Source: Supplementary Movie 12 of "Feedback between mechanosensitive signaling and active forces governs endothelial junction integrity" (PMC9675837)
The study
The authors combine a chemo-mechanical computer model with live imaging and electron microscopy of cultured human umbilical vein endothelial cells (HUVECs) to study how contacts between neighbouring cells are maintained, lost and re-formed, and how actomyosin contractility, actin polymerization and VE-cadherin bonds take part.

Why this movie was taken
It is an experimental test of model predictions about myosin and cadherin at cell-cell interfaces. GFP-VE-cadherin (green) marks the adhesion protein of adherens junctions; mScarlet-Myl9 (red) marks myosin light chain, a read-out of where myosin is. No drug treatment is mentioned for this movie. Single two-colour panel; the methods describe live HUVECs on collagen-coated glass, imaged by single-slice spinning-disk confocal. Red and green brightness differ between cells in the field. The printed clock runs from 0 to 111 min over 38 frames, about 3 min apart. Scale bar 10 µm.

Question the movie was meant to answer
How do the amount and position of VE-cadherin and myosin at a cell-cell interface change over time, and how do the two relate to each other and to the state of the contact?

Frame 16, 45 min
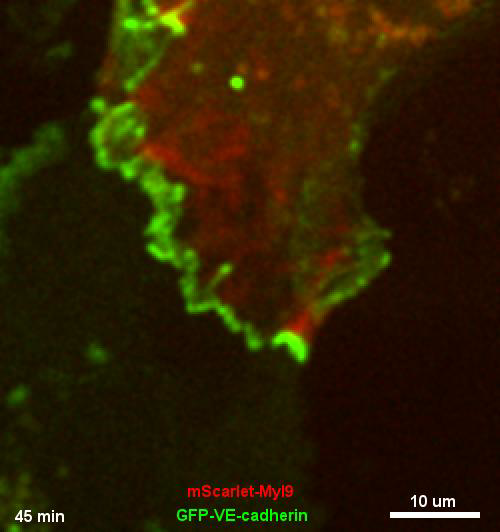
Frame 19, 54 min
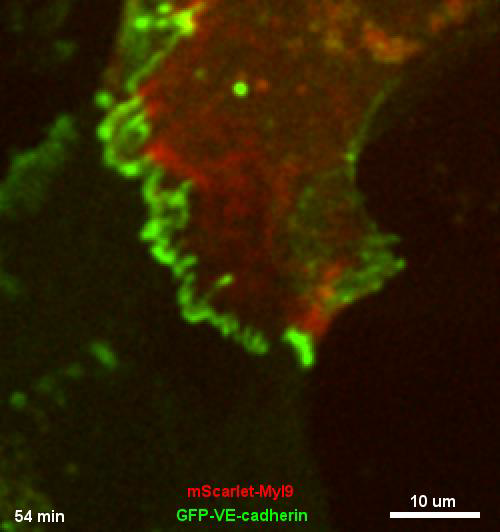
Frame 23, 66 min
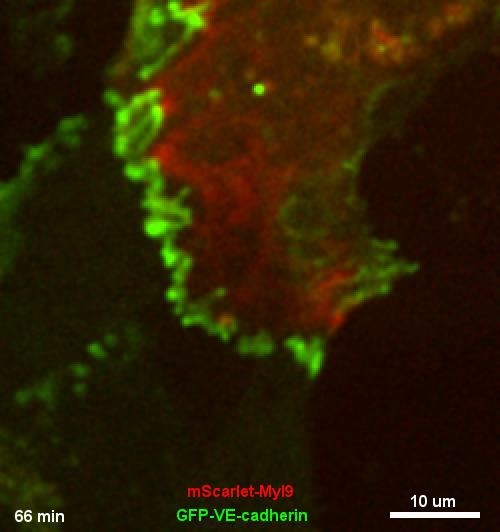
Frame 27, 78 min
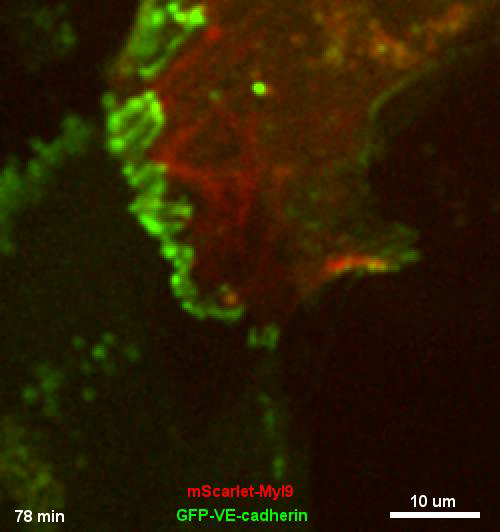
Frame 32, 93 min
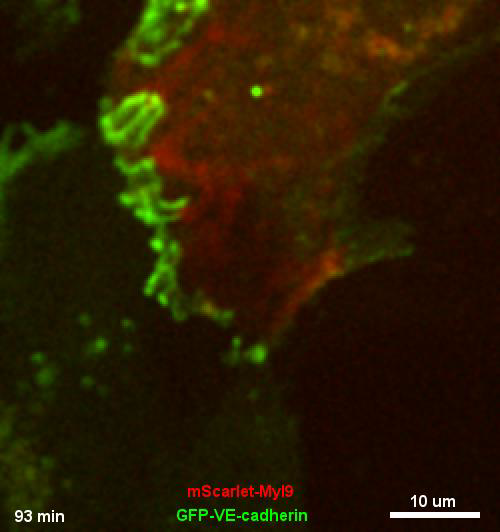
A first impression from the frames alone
Local order is Myl9 decline, plaque loosening, rupture, then Myl9 bundling. Seen: Myl9 is dense against the compact plaque at 54-57 min, dims and withdraws from about 60 min as the plaque loosens into strands, is diffuse at 75 min, and is a sharp edge bundle only at 78 min after the break. Inference: local myosin may have been holding the plaque compact, so that its withdrawal permitted cadherin dispersal, after which residual or long-range tension broke it. This would be release followed by rupture, rather than a myosin surge that tears the contact. A short surge inside the 3 min interval is not excluded, and lower-contact cadherin had already been falling since about 27 min, so Myl9 withdrawal cannot explain the start of the loss.

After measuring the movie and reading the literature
Myosin backs away before a contact snaps
In the one blood-vessel-cell contact filmed, the myosin pressed against an adhesion patch ended up about 3 µm away while the patch frayed, and the contact then snapped back; the two changes happened together, so which caused which cannot be told.

An endothelial cell holds its neighbour through patches of VE-cadherin, which myosin can strengthen or tear. The first reader saw myosin leave a patch before it broke, and proposed that a lost grip prepared the break. That causal idea cannot be tested here: it needs force, faster frames and more ruptures. There is one rupture in one movie with a myosin marker.

The event itself is real. After bleed correction, Myl9 beside the plaque falls from about 60 units at 57 min to 6 at 75 min, and a 2.8 µm separation opens between wedge and plaque. The plaque frays: mean GFP drops by more than a third and compactness halves. At 78 min most of the outer plaque is gone and Myl9 lies in a thin edge bundle. Whole-cell red, background and sharpness show no matching step.

The stated order is not shown. Both signals reach half-fall at 62 min; lag statistics show no Myl9 lead and lean weakly towards cadherin. Clipped green before 60 min could hide earlier cadherin loss. Myl9 also rose by almost half from 45 to 54 min before withdrawing, as the paper says. The withdrawal is mostly displacement, but 28-32% of the wedge signal is lost too. The final bundle holds no extra Myl9.

I favour retraction, at about 55%. A dense wedge backs away, weak signal remains between it and the plaque, and the edge leaps 3.4-4.1 µm in the break interval, with faint fibres across the gap. Recoil implies tension at the break; its earlier course is unknown, the edge trace is noisy before 72 min, and a local focus shift is possible.

None of five other movies has a myosin marker. By eye, three of three untreated movies show cadherin strands across opening gaps. In both Y-27632 movies cadherin dims and broadens, which suits release; in one of them a compact plaque re-forms under the drug, which does not.

The paper already shows the core. Fig. S6a stills match this movie, and S6b-c means over four junctions show myosin rising, then both signals declining before failure, while text and caption stress rising myosin and tension. What remains is a caution from one contact: a junction ROI may not separate lost myosin from myosin that has moved away. Published work supports both roles of myosin, and one HUVEC study links relaxation with cadherin clustering, not dispersal.

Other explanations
(a) Release then rupture (reader's view), about 17%. For: both fall together; 28-32% of wedge Myl9 really is lost; ROCK inhibition dims and spreads cadherin (Movie 4 total 895k to 230k, index 9 to 21); myosin/ROCK block weakens junctions in print. Against: no Myl9 lead; dense wedge remains; recoil; in Movie 4 a compact plaque re-forms under Y-27632 (p99 207 at index 60). The drug is global and its dimming may include bleaching or focus.

(b) Adhesion weakens first (turnover, endocytosis, neighbour movement) and myosin loses its anchor, about 18%. For: plaque area and GFP were falling before 57 min while Myl9 rose; lag statistics lean to cadherin first, 0.41 versus 0.11, from 9-10 steps. Against: half-falls coincide.

(c) Authors' account: more myosin, then cadherin loss and failure. On the longer scale this is supported here: Myl9 rises 47% from 45 to 54 min before the steep cadherin fall, and it is compatible with retraction. What is not seen is a rise during the last 18 min; a surge inside one 3 min interval is not excluded. Counted within the leading view.

(d) Local z shift, thinning, bleaching or display as the main cause, about 10%. No matching step in background or whole-cell red; single slice, so local z is untested.

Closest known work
PMC9675837 (source, opened; nearest): same event in Fig. S6, including the mean myosin and cadherin decline in 4 junctions. Left as new: only that near the break the Myl9 fall in 1 contact is mostly displacement, with no detectable lead and no Myl9 gain in the edge bundle.

PMC4947187 (passages opened): HUVEC focal adherens junctions under unbalanced actomyosin pulling move towards the pulling cell. Same: one-sided pull on junction plaques. Differs: no myosin channel or rupture sequence in the passages read.

PMC6756789 (passages opened): in MDCK doublets NMIIA gives tugging force, NMIIB clusters E-cadherin; Y-27632 or blebbistatin leads to separation. Same: myosin can hold and pull. Differs: epithelial, junction formation. It cites Hoelzle and Svitkina 2012 (not opened) on myosin and VE-cadherin at nascent endothelial junctions.

PMC13137838 (passages opened): in HUVECs shear-induced MLC dephosphorylation goes with VE-cadherin linearization; Y-27632 lowers TER. Differs: relaxation goes with clustering, not dispersal.

PMC5738342, PMC6125323, PMC13043941: abstracts in search only, not opened.

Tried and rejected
A check distances: bar length misread (109 px including text; 90 px). A check radial edge: jumped between internal gaps; replaced by column-wise edges, which are still noisy before 72 min. Myl9 lead over cadherin: tested by half-fall and lagged correlation, not found. New Myl9 recruitment at the edge: rejected by total and thresholded mass. Bleed-through as the source of the wedge: rejected, since red peaks where green is low at 60-66 min. Y-27632 movies as a test of release: mixed and global. Pure displacement of Myl9: also rejected, since 28-32% of thresholded mass is lost.

